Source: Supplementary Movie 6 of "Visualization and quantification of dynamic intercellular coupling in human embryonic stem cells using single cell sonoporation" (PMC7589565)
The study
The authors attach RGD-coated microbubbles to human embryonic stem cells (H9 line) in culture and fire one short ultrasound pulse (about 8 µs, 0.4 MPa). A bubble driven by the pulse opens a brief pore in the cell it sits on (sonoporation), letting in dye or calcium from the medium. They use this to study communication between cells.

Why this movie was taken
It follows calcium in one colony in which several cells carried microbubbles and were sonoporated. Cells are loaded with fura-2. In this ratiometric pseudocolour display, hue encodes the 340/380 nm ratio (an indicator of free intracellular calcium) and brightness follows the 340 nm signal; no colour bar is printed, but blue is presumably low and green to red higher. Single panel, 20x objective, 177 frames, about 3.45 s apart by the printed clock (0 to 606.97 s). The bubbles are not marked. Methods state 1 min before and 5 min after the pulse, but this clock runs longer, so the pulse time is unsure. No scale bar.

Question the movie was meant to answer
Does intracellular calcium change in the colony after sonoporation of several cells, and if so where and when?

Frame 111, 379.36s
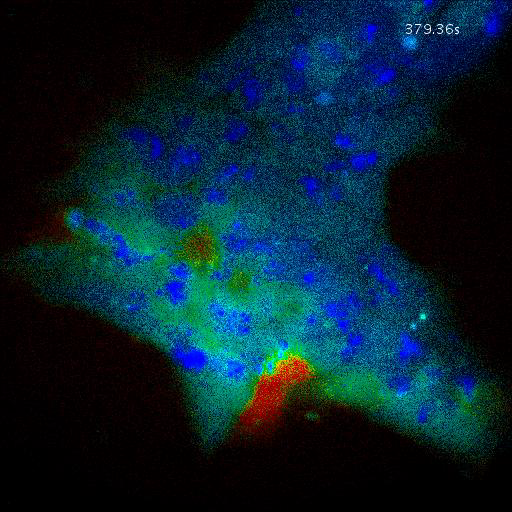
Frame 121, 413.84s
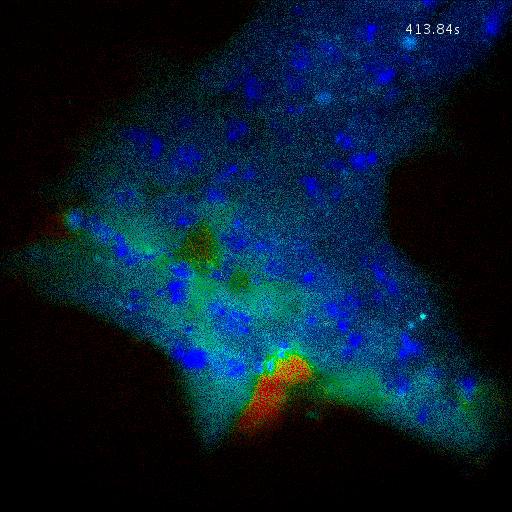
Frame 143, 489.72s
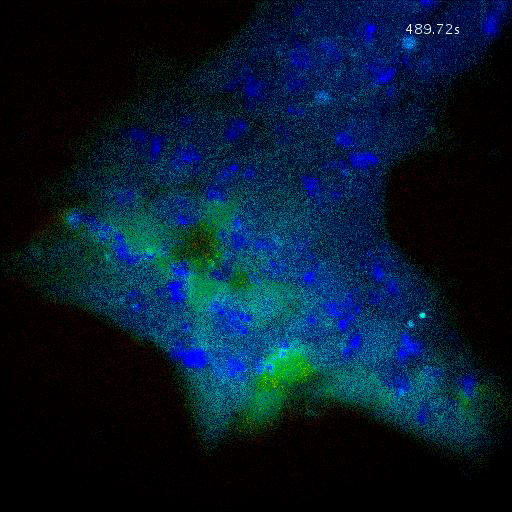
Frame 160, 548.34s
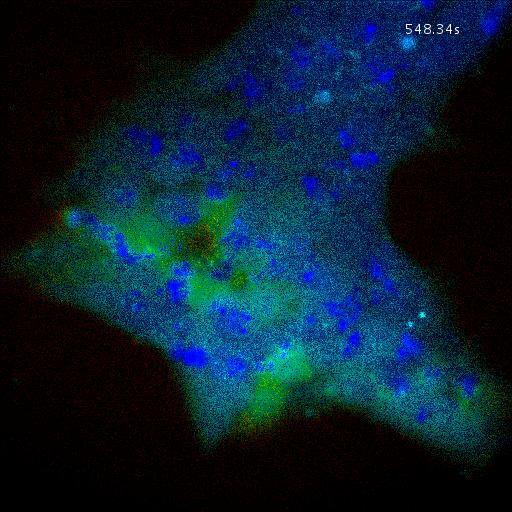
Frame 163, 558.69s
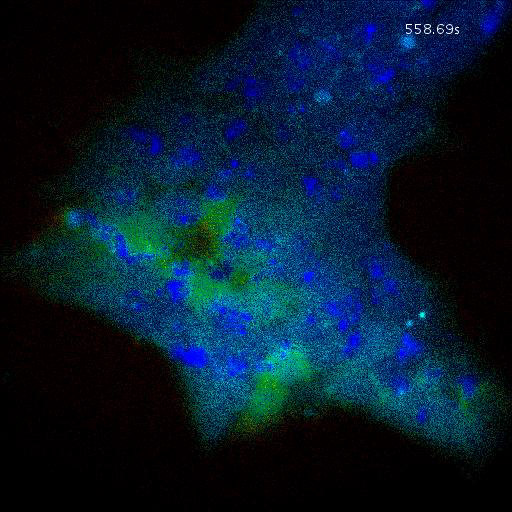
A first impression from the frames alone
Saturated cells recover late and together, and the neighbouring strip clears at the same time. Frames show: both parts of this site hold a very high ratio for over a minute, then fall steeply from about 438 s to about 476 s. The nearly level strip beside them starts clearing over the same interval. Inference: resealing of one pore may shut off supply to a small coupled group, which would make the recovery as informative about coupling as the initial wave. Fura-2 saturation could hide an earlier, gradual decline and create the apparent switch.

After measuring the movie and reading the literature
Overloaded neighbours of a wounded cell clear together
At one of four wounded sites in one movie, two calcium-overloaded stem cells and part of a third area began to clear within about six seconds of each other some 135 seconds after the pulse, but what caused the shared start was not tested.

The cause of this event cannot be tested here: no junction block, repair reporter, low-affinity dye or raw ratio is available. What can be tested is whether the shared start is real, and at this one site it is.

One cell next to the bubble turns red in the first frame after the pulse, and its 340 signal drops from 0.45 to 0.20 in about five frames. The outer and inner cells reach half their rise later, at 317 and 324 s. They are therefore probably neighbours of the wounded cell, an inference because I saw no bright-field image.

Both hold a high ratio for about two minutes. Outer breaks downward at 443 s, inner at 447 s and the near half of the strip at 449 s: 3 of 3 named regions within about six seconds, while seven control regions and the far strip show no such hue break. This is 1 of 4 sites in the movie and 0 of 5 other movies opened. Completion is not shared: outer stops at about four times its resting ratio, and inner is still falling at 607 s.

The usual artefacts do not explain the outer cell. Only 4-6% of its pixels are clipped before the break, and the break stays at 441-443 s under four assumed dye ceilings. The strip loses about 12% of its 340 brightness while the nearer left neighbour is unchanged, so it is not glare.

Several results go against a neat sequence. Half-times run outer, inner, wounded remnant, strip, but inner's 10% point (434 s) precedes outer's (443 s). The 340 channel alone confirms the strip break, only weakly the outer, and not the inner. The left neighbour also lies beside the outer cell and does not bend.

I favour an end of calcium entry into this small group, at about 40%. Resealing of the bubble's pore is not shown, since the wounded remnant does not lead, but it is too dim to exclude. Pumps finishing cell by cell and gap-junction closure remain open. In S8 an isolated cell also holds and then falls abruptly while losing dye, so abruptness is no evidence of coupling.

The paper plots late recovery of single cells (Figs 8C, 9F) and gives wave speeds for this movie; the supplementary figure itself could not be displayed. Its pore life of about 5 s does not by itself account for the plateau. Sustained calcium in neighbours of a killed cell is known in cardiomyocytes. What is left as new is the near-common start of recovery, seen once.

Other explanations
1. Each cell clears its own overload with pumps at capacity, and near-common onset reflects similar loads or chance (about 25%). For: S8 shows an abrupt fall in an isolated cell (hue 0.065 to 0.417, frames 165-171), so coupling is not needed for abruptness; outer and inner have different rates and endpoints. Against: S8 is confounded by dye loss (0.70 to 0.13); the unsaturated strip bends at the same time; outer stops at 0.30 and not at rest.
2. Gap junctions between wounded cell and neighbours close and end the supply (about 20%). For: the cells bordering it clear. Against: the wounded remnant falls too; closure was not imaged.
3. Saturation hides a smooth decline (about 8%). For: 57% of outer pixels clipped at frame 95; a dye ceiling cannot be known from the movie. Against: 4-6% clipped at frames 121-129; with four assumed ceilings the outer break stays at 441-443 s and slope steepens 2.4- to 11-fold. Weaker for inner: 1.6- to 4-fold.
4. Illumination, focus, glare or background (about 7%). For: dim frames 134-135 fall inside the event; left margin changes near the same time. Against: break precedes those frames; half-times were fitted without them; the left neighbour, nearer the bright cell, keeps 340 at 1.00 while the strip loses about 12%.

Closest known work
Nearest opened: PMC7771078 (passages): killing one cardiomyocyte by laser gives sustained calcium in neighbours, probably through gap junctions, with slower recovery near the dead cell. Same: neighbours of a wounded cell overload and recover late. Differs: cardiomyocytes, laser, ring averages. Left as new: near-common abrupt onset of recovery in a few identified cells, at one site.
PMC7589565 (source, opened): late peaks and recoveries of single cells.
PMC7823641 (opened, search words gave no match): calcium and death after bubble cavitation; nothing found on neighbours.
PMC7014422, PMC11432632 (abstracts only): calcium/calmodulin gating of gap junctions; plausibility of rival 2.
PMC3629559 (abstract only): wound calcium flash through gap junctions in fly epidermis.

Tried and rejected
Clipping as cause of the switch: rejected for outer, less firmly for inner. Glare onto the strip: rejected by the unchanged left neighbour. Dye loss: disfavoured by opposite 340/380 changes. Left-margin site as a second case: not counted. An ordered sequence outer, inner, strip: reported as half-times only, since inner's 10% point comes before outer's. S9 boxes lay partly at cell edges, so S9 rests on Fig 8C.

